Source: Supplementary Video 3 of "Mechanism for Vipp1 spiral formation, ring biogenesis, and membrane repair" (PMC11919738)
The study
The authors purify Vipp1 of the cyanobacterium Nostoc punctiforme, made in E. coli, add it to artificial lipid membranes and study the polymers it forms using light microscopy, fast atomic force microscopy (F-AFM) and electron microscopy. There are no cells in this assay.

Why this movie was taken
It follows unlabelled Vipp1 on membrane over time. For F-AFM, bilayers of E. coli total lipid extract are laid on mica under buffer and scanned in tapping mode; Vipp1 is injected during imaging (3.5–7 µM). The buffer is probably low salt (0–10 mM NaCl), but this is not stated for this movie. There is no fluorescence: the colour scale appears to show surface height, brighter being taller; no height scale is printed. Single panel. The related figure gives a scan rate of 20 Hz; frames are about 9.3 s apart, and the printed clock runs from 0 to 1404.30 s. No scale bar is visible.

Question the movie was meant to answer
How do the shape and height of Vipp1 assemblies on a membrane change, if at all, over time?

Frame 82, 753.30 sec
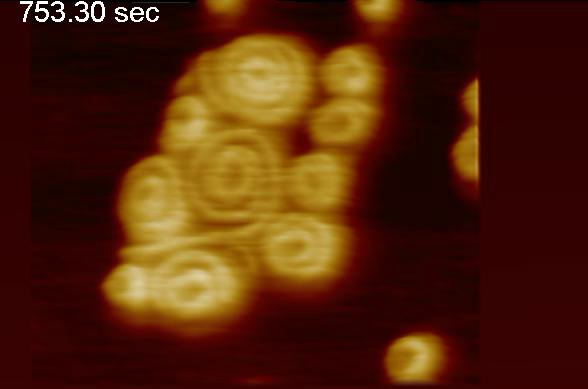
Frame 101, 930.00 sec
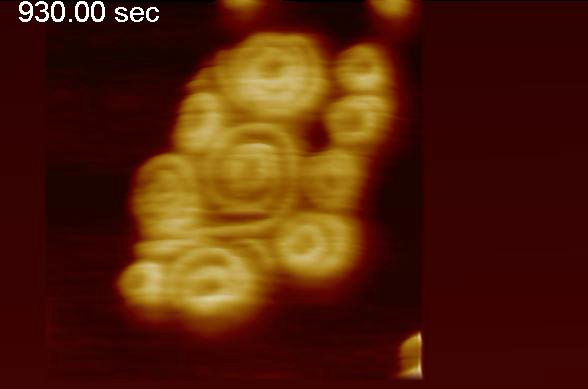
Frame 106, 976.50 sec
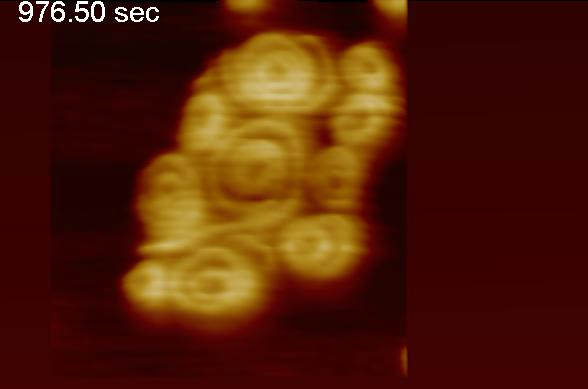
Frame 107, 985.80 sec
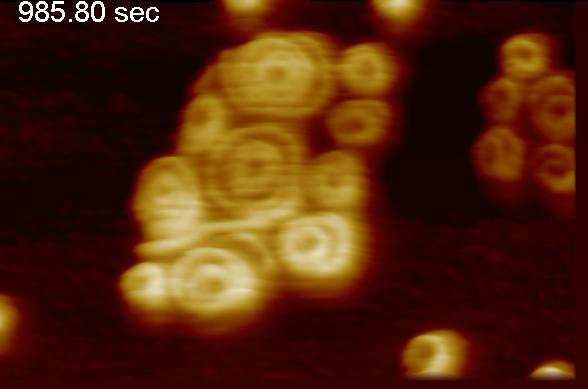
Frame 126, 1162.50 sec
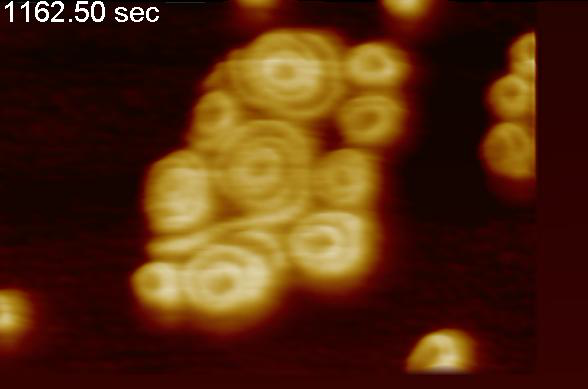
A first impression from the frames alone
The central core rises and sinks twice without an ATPase. Seen: the core stands above its turns at about 790-875 s, is lower by 930-986 s, rises again by about 1265-1358 s and is nearly level at 1404 s. Width changes little during these swings. Established: no AAA+ ATPase was added, and eukaryotic ESCRT-III spirals are described as storing elastic energy and buckling on soft supports. Inference: loosely coupled turns may switch reversibly between flat and domed states, perhaps lifting membrane. Exchange of a few subunits or variable tip compression could give the same height trace.

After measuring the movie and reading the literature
Spiral's centre rises; its sinking is doubtful
The centre of a flat Vipp1 protein spiral ends higher above its surrounding turns, as the authors report, but the first claimed sinking is mostly shared by other structures on the same scan lines, and two small centre-only dips cannot be told from imaging effects without raw data.

The deciding tests (raw height, trace against retrace, setpoint) cannot be run on this movie, so no cause for the sinking is shown. What follows is one central spiral in one movie, with two other spirals as comparison.

Vipp1 spirals tighten inwards until the centre closes into a ring, which the authors describe as rising about 1 nm above the turns. The reader proposed that one core rises and sinks twice, as a reversible flat-to-domed switch without an ATPase.

I compared that core with its own outer turns on the same scan lines. It rises from 3 units at 632-725 s to 21 at 791-874 s, about 0.35 nm by a rough calibration, while a small inner ring becomes clear. The low point followed a reframing at frame 66; from 502-595 s the gain is only 10 units. All three spirals measured end with higher cores, as maturation predicts, though part of this is a shared step at frame 138. Fig. 3b plots this same spiral's rise at two times.

The sink at 930-986 s is mostly not a property of the core. The core falls 35 units, its outer turns 30, and both neighbours on those rows fall, while the top and lower-right structures hardly change. That fits line levelling. Against this, when the field resets at frame 107 the neighbours rebound about 40 units but the core only 7, so the reset does not prove the cause, and sinking of the whole spiral is not excluded.

Two dips are specific to the core. At 1107-1162 s it loses 6 units relative to its turns, with no reframing and no fall in the top spiral's core. In the last four frames it loses 13, after a one-frame drop of several assemblies at frame 148. These are 0.1-0.25 nm, above frame noise, in one of three spirals. Tip force, local rearrangement and true settling all fit; elastic switching is untested.

Video 1, measured in two spirals, shows net rises and no clear cycle, but lasts only 100 s; Video 2 was not measured.

The nearest paper I opened shows Snf7's innermost ring buckling reversibly on soft supports, downwards by about 2 nm, and never on mica. Only a small, partial dip in Vipp1 on mica would be new.

Verdict: the net rise is supported and published; the first sink is probably a levelling effect; the small core-specific dips are a weak lead needing raw data and a setpoint series.

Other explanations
1) Genuine partial settling or reversible tilt of the core (about 15%). For: core-specific dips at 1107-1162 s and 1376-1404 s, without matching change in the top spiral. Against: 1 of 3 spirals; small (0.1-0.25 nm); no full return to flat after 791 s; the last begins with a global step and has no return; rigid mica; elastic switching untested.
2) Tip force or tip state change, especially after 1358 s (about 15%). For: one-frame drop at 148 in several assemblies; soft tall core would compress most. Against: top spiral's core offset unchanged.
3) Subunit exchange or local rearrangement in the core (about 5%). For: turns look less regular at the end. Against: inner ring width unchanged (27 to 28.5 px); 9.3 s frames cannot show exchange.
4) Levelling curvature explains even rise 1 (about 5%). For: neighbours minus outer turns fell 34.5 to 3.5 as D rose; geometric correction reduces the rise to 9.7 to 22.1; the frame-66 fall coincides with reframing. Against: the +37 jump in that difference at frame 107 moved D by only +2.

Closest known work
Nearest: PMC9023468 (opened, passages): yeast Snf7 spirals by HS-AFM; innermost ring 'could reversibly buckle out of plane and back' (Fig. 8e, Supplementary Movie 16), homopolymer, on soft supports, an indentation about 2 nm deep, 'never observed on mica'. Same: inner-ring height change without an ATPase. Different: protein, direction (down, not up), support, size. PMC11919738 (source, opened): same spiral, net rise and ring protrusion; no falls. What would be left as new is only a 0.1-0.25 nm partial core dip in one Vipp1 spiral on mica, not established. PMC11919686 and PMC7577978 (opened by keyword): Vipp1 cryo-EM assemblies and IM30 carpets; no spiral height cycling in passages seen. PMC8281802: abstract only.

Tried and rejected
Absolute brightness: confounded by gain and level. Core minus row neighbours: jumps from about +30 to about -13 at frame 107 (a check plot). Quadratic bow correction (0.19, from geometry): 9.7 (69-79), 22.1, 19.4, 16.3, 25.6, 25.5, 19.0, 19.8, 27.8, 36.2, 23.1; not relied on because reframings at 66 and 107 do not fit one coefficient. An earlier claim of mine that the sink was field-wide and undone by the frame-107 reset is withdrawn: it is row-linked, and the core recovers only +7 at the reset. My claim that D never returns to its starting level holds only against 632-725 s; against 502-595 s (11.5) the 1107-1162 s value (13.2) is similar. No obvious duplicate frames; discontinuities at 66, 107, 138 and a smaller one at 148.

